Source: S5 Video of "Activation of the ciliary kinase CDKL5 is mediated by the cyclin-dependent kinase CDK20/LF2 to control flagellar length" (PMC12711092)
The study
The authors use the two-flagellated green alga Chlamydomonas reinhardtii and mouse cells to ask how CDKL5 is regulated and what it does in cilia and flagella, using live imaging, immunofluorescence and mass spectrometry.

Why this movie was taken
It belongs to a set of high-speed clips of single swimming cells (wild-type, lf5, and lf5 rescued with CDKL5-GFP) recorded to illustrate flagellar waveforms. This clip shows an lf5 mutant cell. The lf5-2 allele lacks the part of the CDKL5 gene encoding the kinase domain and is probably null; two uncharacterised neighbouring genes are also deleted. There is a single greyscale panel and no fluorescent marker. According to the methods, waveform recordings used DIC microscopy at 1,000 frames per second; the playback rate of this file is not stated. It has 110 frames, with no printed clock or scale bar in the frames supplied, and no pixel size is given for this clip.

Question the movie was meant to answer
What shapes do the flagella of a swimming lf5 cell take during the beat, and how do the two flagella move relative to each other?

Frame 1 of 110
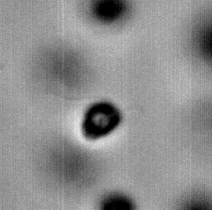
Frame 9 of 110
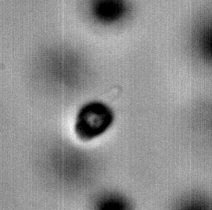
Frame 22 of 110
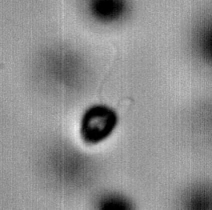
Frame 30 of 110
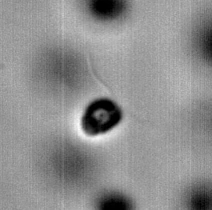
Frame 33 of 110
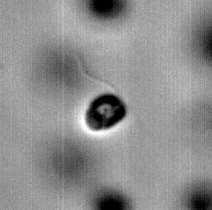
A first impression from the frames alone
The slip pattern may be a repeating 3:2 rhythm rather than random drift. The notes' recovery hooks give three beats of the faster flagellum (about 37, 62-63, 83, 103) and two of the slower (about 37, 70, 101-102) in nearly the same 65-66 frames. The lag at each slow hook seems to alternate: about 7 frames at frame 70 and near zero at 37 and 102. Frame 1, with one flagellum trailing and the other hooked, suggests a similar non-zero lag at frame 5. Whole postures also recur about 64-66 frames apart: 1 and 66 (one trailing, one hooked), 16 and 81 (steep body with a wide loop on the slow side), 22 and 86 (long slow shaft with a small fast loop), 33-35 and 97-100 (S-shaped slow stroke). Inference: the pair may be locked, at least briefly, in a higher-order 3:2 mode, which differs from an isolated phase slip in a 1:1 breaststroke. Two free oscillators with a ratio near 1.5 would look the same over this short clip, which holds only about 1.7 cycles.

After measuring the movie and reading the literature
Mutant's two flagella drift apart, near 3:2
In one mutant algal cell one flagellum made three beats while the other made two, but the clip is too short to show that this is a fixed rhythm, and three other mutant cells gave three different ratios, so two poorly coupled flagella running at their own speeds is the likelier reading.

The test that would settle this, relative phase over hundreds of beats, cannot be run on a 110-frame clip. What can be settled is the beat count and whether it demands a special explanation.

Chlamydomonas normally swims a breaststroke with both flagella in step. In this one lf5 cell they are not. Reading hooks from every frame, the upper-left flagellum hooks at 5.5, 37.5, 71 and 102.5, the lower-right at 18.5, 38, 63.5, 84 and 103.5. The period ratio is 1.50 +- 0.03. Three lags are measurable: -0.5, 7.5 and -1 frames; a fourth, at frame 5, is not, because the fast hook before it precedes the clip. Body velocity recurs at 63-64 frames with r = 0.91. No frames are repeated or spliced. So the first reader's count holds, once.

Locking is not shown. Uncoupled simulated flagella with a ratio of 1.4-1.6 pass the same recurrence test in 12-43% of clips and match the body recurrence in 16-40%. Speaking for locking, coupled pairs pass in 77-87% and uncoupled pairs of arbitrary ratio in about 5%. But 3:2 was picked after the fact from several simple ratios.

Other cells favour a spread. Of three more lf5 cells, none shows 3:2: one beats 1:1 (S8), one at 1.23 +- 0.03 (S7) and one at 2.20 +- 0.04 (S6). S7 does fit 5:4, so I cannot exclude locking there either; S6 misses 2:1 and its phase gain moves from 2.35 to 2.15. One wild-type and one rescued cell beat 1:1. In the three unsynchronised lf5 cells the fast flagellum beats about every 18-21 frames, near the wild-type cell's 21, and mainly the slow one differs (24, 32, 40). That is three cells; its cause is untested. One fast beat that began in step lasted 25.5 frames rather than about 20, so the pair may interact.

The paper reports the asynchrony itself, about half of lf5 beat cycles, 0-100% per cell in Fig 2E; I found no per-flagellum ratios there, in S3 Fig or in the rebuttals by keyword. Slips, drifts and unequal intrinsic rates (57 and 80.5 Hz, ratio 1.41) are known in wild type, so a ratio near 1.5 is unremarkable once coupling weakens. High-order locking is known in driven hair-cell bundles.

Conclusion: a real near-3:2 count in 1 of 4 lf5 cells, most likely drift of weakly coupled flagella.

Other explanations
1. True 3:2 mode locking, at least briefly (about 10%). For: ratio within error of 1.5, lags -0.5, 7.5, -1, body recurrence r = 0.91, and coupled simulations pass more often than uncoupled. Against: 3 lags and one full 3:2 cycle in 1 cell; 3:2 was chosen after seeing the data from several simple ratios; 0 of 3 other lf5 cells show it; the model coupling strength (0.2) was chosen, not measured.

2. Ordinary phase slips from a 1:1 breaststroke (about 4%; grades into drift). For: one beat, 38 to about 63, is near in phase. Against: no sustained 1:1 stretch, and the slow flagellum keeps a 31.5-33.5 frame period throughout.

3. Artefact: misassigned flagella, spliced frames or focus loss (about 1%). Against: both flagella can be followed through their strokes and frame differences are smooth. Only the fast flagellum before frame 18 is uncertain.

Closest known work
Nearest: PMC3973360 (passages read). Wild-type slips and drifts; the trans flagellum runs faster for whole numbers of beats; isolated cis and trans beat at 57 and 80.5 Hz and lock to a common frequency when both are present. Same: two unequal oscillators that lose 1:1. Differs: wild-type, long pipette-held records. What is left as new is only the per-flagellum ratios (1, 1.23, 1.5, 2.2) in four lf5 cells.

PMC7616080 (passages read): ptx1 switches between in-phase and antiphase; slip to in-phase frequency ratio about 4/3; asynchronous drift as a tilted potential.

PMC11098555 (passages read): Arnold tongue for entrainment by external flow; no 3:2 in the passages read.

PMC13505981 (passages read): cyb5d1 mutant, coordinated beating 90% to 47%; a similar phenotype.

PMC5156917 (passages read): high-order mode locking in driven hair-cell bundles; same idea, different system.

PMC12711092: source paper.

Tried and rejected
- Other simple ratios: S7 at 1.23 +- 0.03 fits 5:4 but also 6:5; S6 at 2.20 +- 0.04 misses 2:1. Locking in general is therefore not excluded for S7.
- Body recurrence as a test of locking: uncoupled surrogates reach r >= 0.91 in 40% of clips at ratio 1.5 and 29% at 2.0, so it does not discriminate.
- A rule that fast beats lengthen when both power strokes overlap: fits several S6 beats and 38-63.5 in S5, but 18.5-38 and 84-103.5 in S5 overlap and are short.
- Body segmentation was unstable in S3, S4 and S8 (area varies about two-fold), so their beat periods (21, 22, 25 frames) are supported by the frames, not by that track alone. In S8 the left flagellum is hard to follow after about frame 90, so 1:1 is firm only for the first beats.

